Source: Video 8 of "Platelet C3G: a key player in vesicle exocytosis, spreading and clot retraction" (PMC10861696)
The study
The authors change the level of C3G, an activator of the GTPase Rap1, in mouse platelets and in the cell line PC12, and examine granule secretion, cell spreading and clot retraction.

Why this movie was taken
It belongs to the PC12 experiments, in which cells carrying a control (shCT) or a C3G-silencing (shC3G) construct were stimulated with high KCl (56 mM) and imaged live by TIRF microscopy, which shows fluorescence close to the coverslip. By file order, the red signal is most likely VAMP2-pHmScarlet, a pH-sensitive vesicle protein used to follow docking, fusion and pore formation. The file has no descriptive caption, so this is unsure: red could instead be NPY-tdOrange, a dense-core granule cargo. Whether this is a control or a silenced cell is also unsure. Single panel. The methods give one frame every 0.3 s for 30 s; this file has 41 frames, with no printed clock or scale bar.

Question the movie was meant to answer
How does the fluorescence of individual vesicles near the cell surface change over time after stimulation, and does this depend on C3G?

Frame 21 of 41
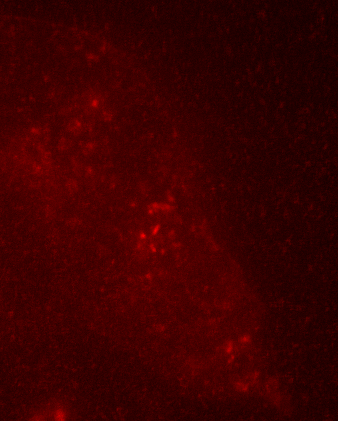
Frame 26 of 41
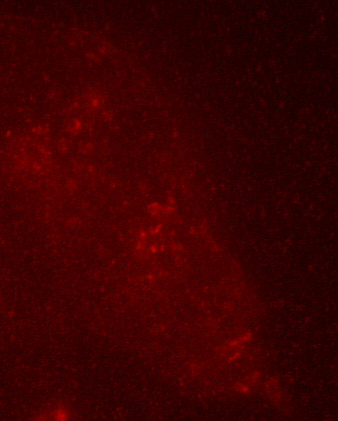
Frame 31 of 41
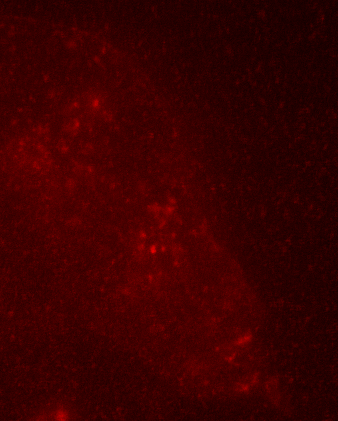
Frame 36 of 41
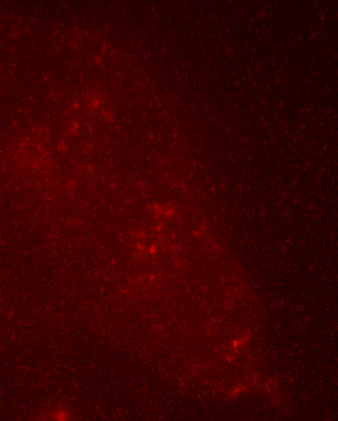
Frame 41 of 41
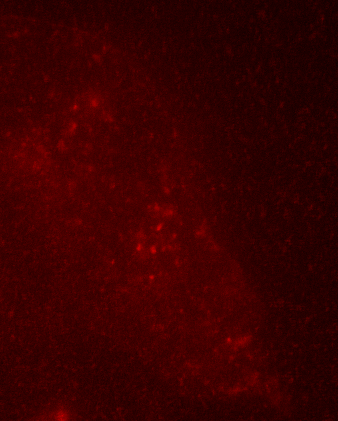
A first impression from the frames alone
A tubule end flares, reaches sideways, is lost, then gathers label again: possible transient pore on a tubular endosome. Seen: the bar is dim and even at frame 31. By frame 33 its inner end carries the brightest compact spot of the movie. The spot persists at 34, narrows and stretches toward the lower satellites at 35-36, and is gone at 37 while the bar remains. A weaker spot re-forms slightly further inward at 38-41. Established: a pH-sensitive VAMP2 brightens when a pore neutralises the lumen. Inference: the tip of a tubule may have opened briefly while still joined to its parent, so label drained back along the tubule instead of spreading as a halo. A tip dipping toward the membrane, or a carrier budding and leaving, explains it at least as well. An opening from a tubule rather than a round granule would be an unusual route in a granule-secretion assay.

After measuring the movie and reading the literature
Bright spot flashes beside a tubular compartment
In one stimulated PC12 cell a single bright blob appears within one frame at the end of a small bar-shaped compartment, stretches into a short rod and is gone four frames later; it could be a piece of membrane moving through the thin lit layer or a brief pore, and this one-colour movie cannot tell them apart.

The tests that would decide between a pore and plain movement, a pH-insensitive second label and an acid pulse, cannot be run on this one-colour file. What follows concerns one event in one cell.

Seen: at the inner end of a bar-shaped compartment near the tapering end of a PC12 cell, a blob appears between frames 32 and 33, peaks at 34, becomes a short near-vertical rod at 35-36, and is gone at 37. Its one-frame rise, +112 grey levels, is first of 306 clear rises in the cell; the next is +64. The field did not drift or refocus and four neighbouring regions showed no flare. Some pixels are clipped.

Two details need correcting. The bar does not simply remain: it falls from 5427 to 2131 counts over frames 30-37. The spot that "gathers" later is about 6 pixels away, although that place was also slightly raised at frames 33-34.

A pore fits the abrupt rise. A faint skirt at 7-12 pixels at frame 34 also fits spread in the membrane, or glare from the clipped core. Draining back along the tubule is not supported, since the bar dims while the tip empties. When the spot goes no ring is left: 1.6 levels at 5-7 pixels, where loss of 3000 counts into the membrane predicts 7.3-10.9 if a pixel is 65 nm, null spread 2.6. Under slower diffusion and larger pixels the prediction drops to 4.4, so the power is moderate. A pore that recloses is not excluded.

Movement explains slightly more: signal is added far beyond what the bar lost, and the blob turns into a rod. Three of seven other strong rises shown travel (two are one dot), but at least two brighten and fade in place, and no approach of the main spot is seen. One of three other red movies has a comparable flash and a bright-tipped rod, label unstated. I favour a carrier or tubule limb moving through the evanescent layer at 58%, by inference.

The paper does not describe this event; Fig. 6K, the only panel with this label, shows round or lobed spots lasting at least 3 s. File order does not match video numbers, so label and genotype are uncertain.

The nearest opened paper, PMC4217495, already reports pore closure and re-opening and suggests endosomal tubules as a source; PMC11839039 reports tubular endosomes open to the surface. Only cell type and label would be new, and they rest on one event of untested cause.

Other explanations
1. Transient pore at the tubule tip, then closure (about 23%). For: one-frame rise, four-frame hold, skirt at f34; established: VAMP2-pHmScarlet rises fast on pore opening. Against: rod-shaped change; the drain-back part is not supported, since the bar loses signal throughout, though a bar leaving the field could hide some gain. Closure with re-acidification needs no late halo, so it is not excluded.
2. Full fusion with membrane spread (about 7%). For: fast rise and f34 skirt. Against: skirt is gone at f35 and no ring at f37. The test has moderate power: at 130 nm per pixel and 0.05 um2/s the predicted ring is only 4.4.
3. Budding from, or membrane piling up at, the tip (about 10%). For: the bar dims over f30-37 and its end had drawn back from x~235 to x~238 before. Against: bar loss at f32->33 is about 600 counts against a gain of about 5000.
4. Artefact (about 2%). Against: no drift or refocus, steady neighbours, four frames of changing shape. Arrows burned into file 4 are not what is seen here.

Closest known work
Nearest: PMC4217495 (passages opened), persistent receptor exocytosis in neurons with pore closure and re-opening; its discussion suggests recycling tubules connected to endosomes as a possible source. Same: sudden brightening with retained label. Differs: neurons, two-colour and bafilomycin tests. Left as new if the pore reading held: only the cell type and VAMP2 label.
PMC11839039 (passages opened): Rab10 tubular endosomes in HeLaM cells fuse with and stay continuous with the plasma membrane. Differs: lasting connection, other cell and label.
PMC7930027 (passages opened): VAMP2-pHmScarlet rises, then decays by diffusion; the probe also shows docking, so brightening is no proof of a pore.
PMC10400899 (passages opened): review of kiss-and-run against diffusive events and VAMP2 recycling endosomes.
PMC6705249, Jullie et al. 2014 (could not be opened): known only through checks.
PMC4571095 (listing only).

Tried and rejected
Drift, refocus, repeated frames, overlay: rejected. Drain-back along the bar: not supported. Halo prediction: no ring after the spot goes, but a faint skirt at f34; moderate power because pixel size and diffusion are assumed. Full-ring profile: confounded by the dimming bar, replaced by a north-west sector. Match to Fig. 6K: none. File 4's top event is an arrow.

